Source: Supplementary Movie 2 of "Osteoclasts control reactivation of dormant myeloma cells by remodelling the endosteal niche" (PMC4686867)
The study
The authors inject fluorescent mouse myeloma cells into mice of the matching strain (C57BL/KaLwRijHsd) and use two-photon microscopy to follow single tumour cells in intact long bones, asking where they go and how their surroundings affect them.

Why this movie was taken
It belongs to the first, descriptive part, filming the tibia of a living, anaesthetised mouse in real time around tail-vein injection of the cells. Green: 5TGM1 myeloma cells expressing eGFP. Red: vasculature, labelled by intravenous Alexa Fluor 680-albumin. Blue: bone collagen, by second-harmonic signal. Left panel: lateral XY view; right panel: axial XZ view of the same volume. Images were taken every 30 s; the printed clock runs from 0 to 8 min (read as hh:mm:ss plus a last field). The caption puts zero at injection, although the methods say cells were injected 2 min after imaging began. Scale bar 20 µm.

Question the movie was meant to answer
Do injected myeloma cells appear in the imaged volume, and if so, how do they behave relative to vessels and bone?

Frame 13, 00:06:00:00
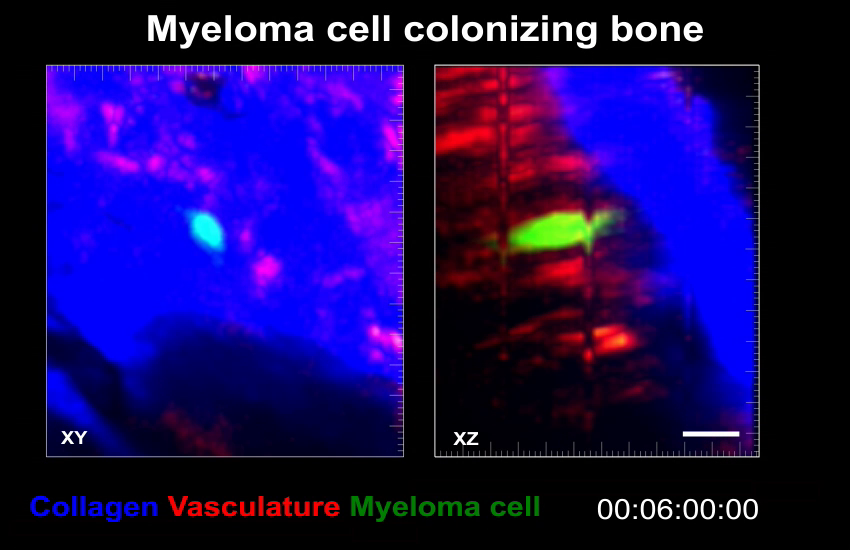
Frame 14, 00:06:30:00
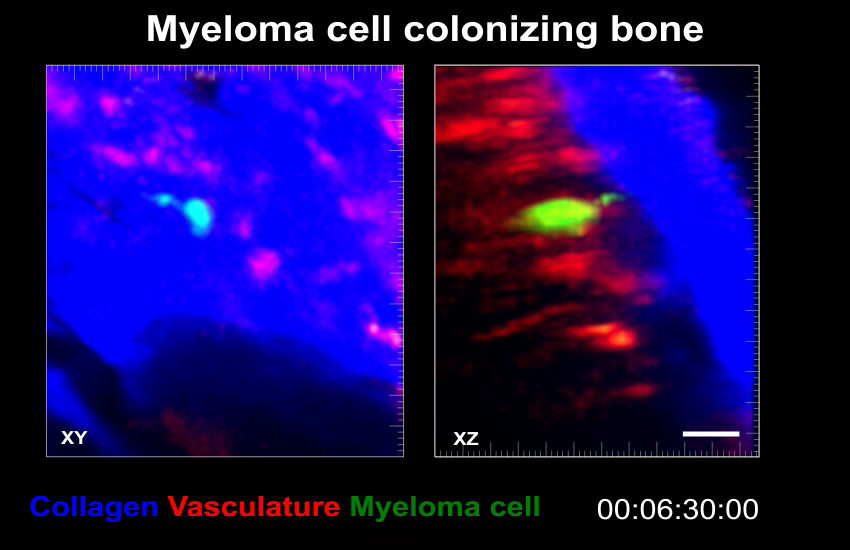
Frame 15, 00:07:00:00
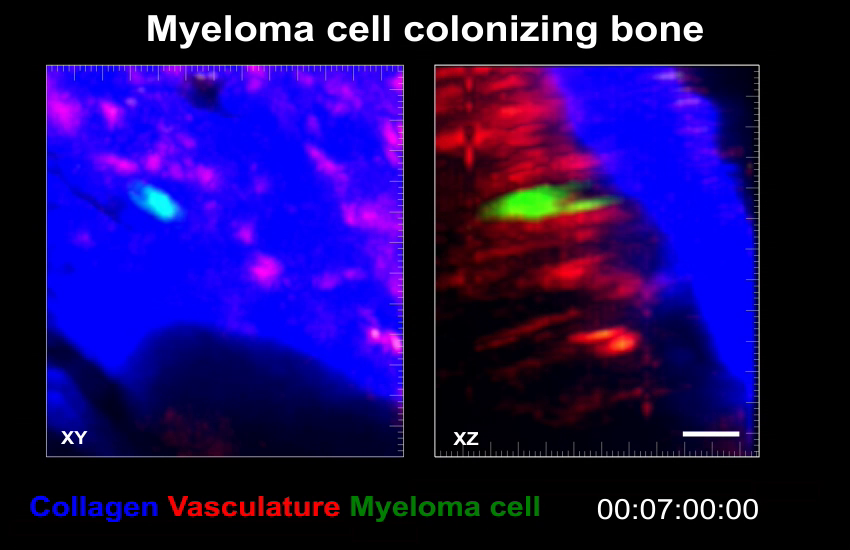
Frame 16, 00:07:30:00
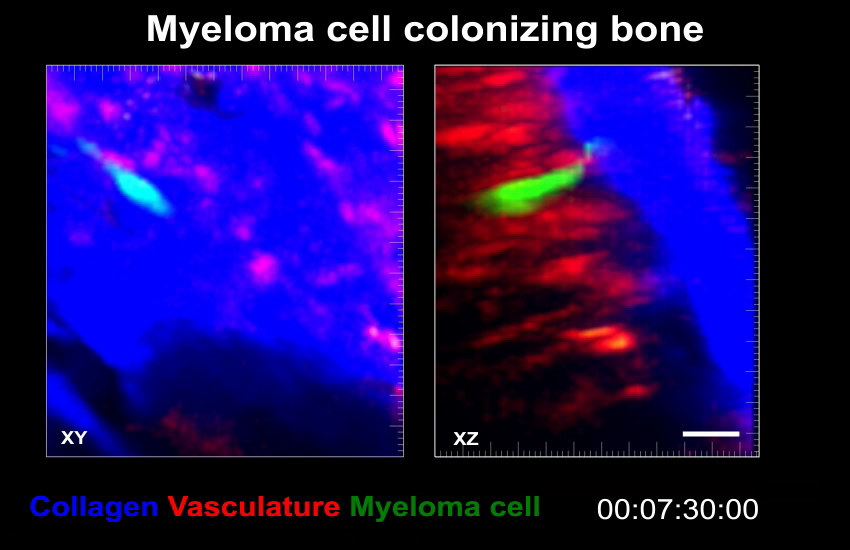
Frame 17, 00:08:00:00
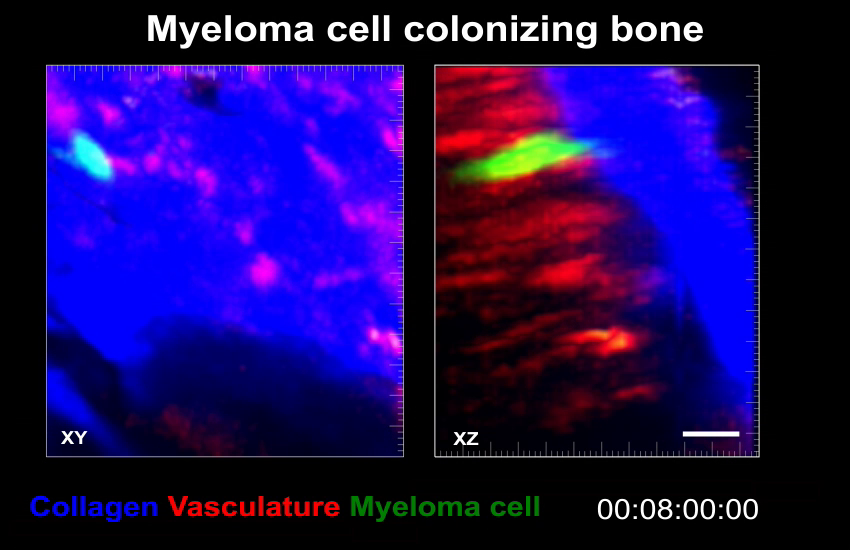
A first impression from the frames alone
A narrow-necked extension appears ahead of the cell, and the bulk occupies that place 30 s later, twice. Seen: at 6:30 a thin neck ending in a bulb reaches roughly 13 µm from a compact body, and at 7:00 the bulk lies there. At 7:30 a longer process extends ahead, and at 8:00 the bulk lies near it. Both views show the process at a matching position. Known: leukocytes lead with protrusions, and deformable cells neck when pressure pushes them through a constriction. Inference: the cell may advance by front extension then rear release, or in pulses through tight spaces, perhaps with a bleb-like front. The strongest alternative is a quick slip caught partway through a depth scan, because the process lies in bone-facing planes offset abruptly from the rest. Its repetition in the same order is what makes it worth checking.

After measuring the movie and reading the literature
Apparent forward arm may be a scan artefact
One myeloma cell filmed in living mouse bone twice seems to push a thin arm ahead of itself, but in both frames the arm begins almost exactly at the depth where the body stops, so it may be one cell that jumped forward during a slow depth scan; the scan direction, which would decide this, is not known.

The deciding test could not be run: neither the raw planes nor the scan direction is available. Two attempts to infer the direction gave nothing, so the explanation below is a lean, not a finding.

What is seen is secure. In 2 of 17 frames, both of the same cell, a neck and bulb lie ahead of the body. Thirty seconds later the cell covers 90% and 100% of those pixels, having covered none in the two frames before.

The question is whether the cell ever had that shape. Each frame is a stack built plane by plane at 2-3 µm steps, taken every 30 s. The axial panel is therefore a blurred record in order of depth, and so of time. In both frames the body stops almost where the bulb begins: signal behind the neck goes to zero within about 8 columns (3 µm) while signal ahead rises. A cut of this kind occurs in 2 of 2 process frames and 0 of 6 others; frame 9 has one too, explained by a jerk that also moves the vessels. Choosing frames for their neck makes this less than independent evidence.

Frame 16 is the stronger case. Its deep planes overlap the cell's previous position and its bone-side planes overlap the next one, with no overlap the other way round. It has no extra bone-side signal. That is what a forward slip would give if scanning ran from deep to shallow. Frame 14 is weaker: its deep planes had already moved, and its edge is softer. I give slip about 60% and 45%.

Other measurements speak against confidence. Edge widths pooled over all rows do not single out frame 16. High overlap in shallow planes also occurs between frames without a process. At 7:00 the cell has two prongs in the same columns, so its outline can truly fork. A real leading process therefore remains open, and its mechanism is untested.

It was not a breath: vessels hold still at both necks, while the same measure catches an 18-19 px jerk in frame 13. The one comparable movie shows no process but does show a cell with a plane-sharp edge.

The paper appears to print the 6:30 frame in Figure 1a without comment on shape and describes colonizing cells as crawling and arresting. The cell's last steps, 18-35 µm/min, exceed the 3.6-3.8 µm/min reported for resident B-lineage cells; carried or crawling cannot be told. What is left is a caution about one published shape.

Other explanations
1. Real leading protrusion, then the bulk follows (about 30% for frame 16, 45% for frame 14; includes rival 2). For: the process lies where the cell is next in 2 of 2 events; needs no assumption on scan direction; frame 15 shows two prongs in the same columns (141-150), so the outline can truly fork. Against: the near-plane-sharp cut and the absence of the usual bone-side tail at the body in frame 16.
2. Necking through a tight vessel or gap by flow or pressure (within rival 1, not separable). For: red signal around the cell. Against: vessel walls are not resolved in projections.
3. Breathing jerk (under 3%). It notches the cell in frames 9 and 13, but red is steady at the necks in frames 14 and 16.
4. Second small cell or debris (under 5%). Not excluded by colour, but the bulb is seen only ahead of the cell and is inside it next frame.
5. Two events in one cell are too few to show a repeating cycle, whichever reading holds.

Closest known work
Nearest opened: PMC4686867 (source): same cell, apparently the same frame in Fig. 1a; shape and movement during a scan not discussed in the passages read.
PMC7187339 (opened, passages): motion artefacts in intravital multiphoton imaging; the passages treat tissue movement, not a cell moving between planes.
PMC11466647 (opened, passages): B-lineage cells in mouse tibia at 30-s intervals, mean velocity 3.6-3.8 µm/min; resident cells, much slower.
PMC6082970 (opened, passages): cancer cells tracked in mouse marrow near vessels; no neck or protrusion found in the passages.
PMC8423822 (opened, passages): leader blebs of melanoma cells in microchannels; similar outline if real, but in vitro and another cell type.
PMC6699134 (abstract only): tumour cells arrest and elongate in brain microvessels.
Left as new: only the caution that this published shape may be two time points in one stack.

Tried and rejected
Tissue jerk at the neck: rejected, frame 13 as positive control. Scan direction from tilt against speed: null. Scan direction from jerk timing: null for both directions. Scan direction from Movie 1: at 59:00 a fainter green spot lies deeper than the cell at 58:30; this would fit deep-to-shallow scanning but may be another cell, and my box signal is contaminated by the drawn circle, so it is not used. Frame 9 edge quartiles unreliable at the 200-column limit. Edge quartiles over all rows do not separate frame 16 from the others (shallow median 5.0 µm), because they mix bulb and body; only the row-resolved test does.

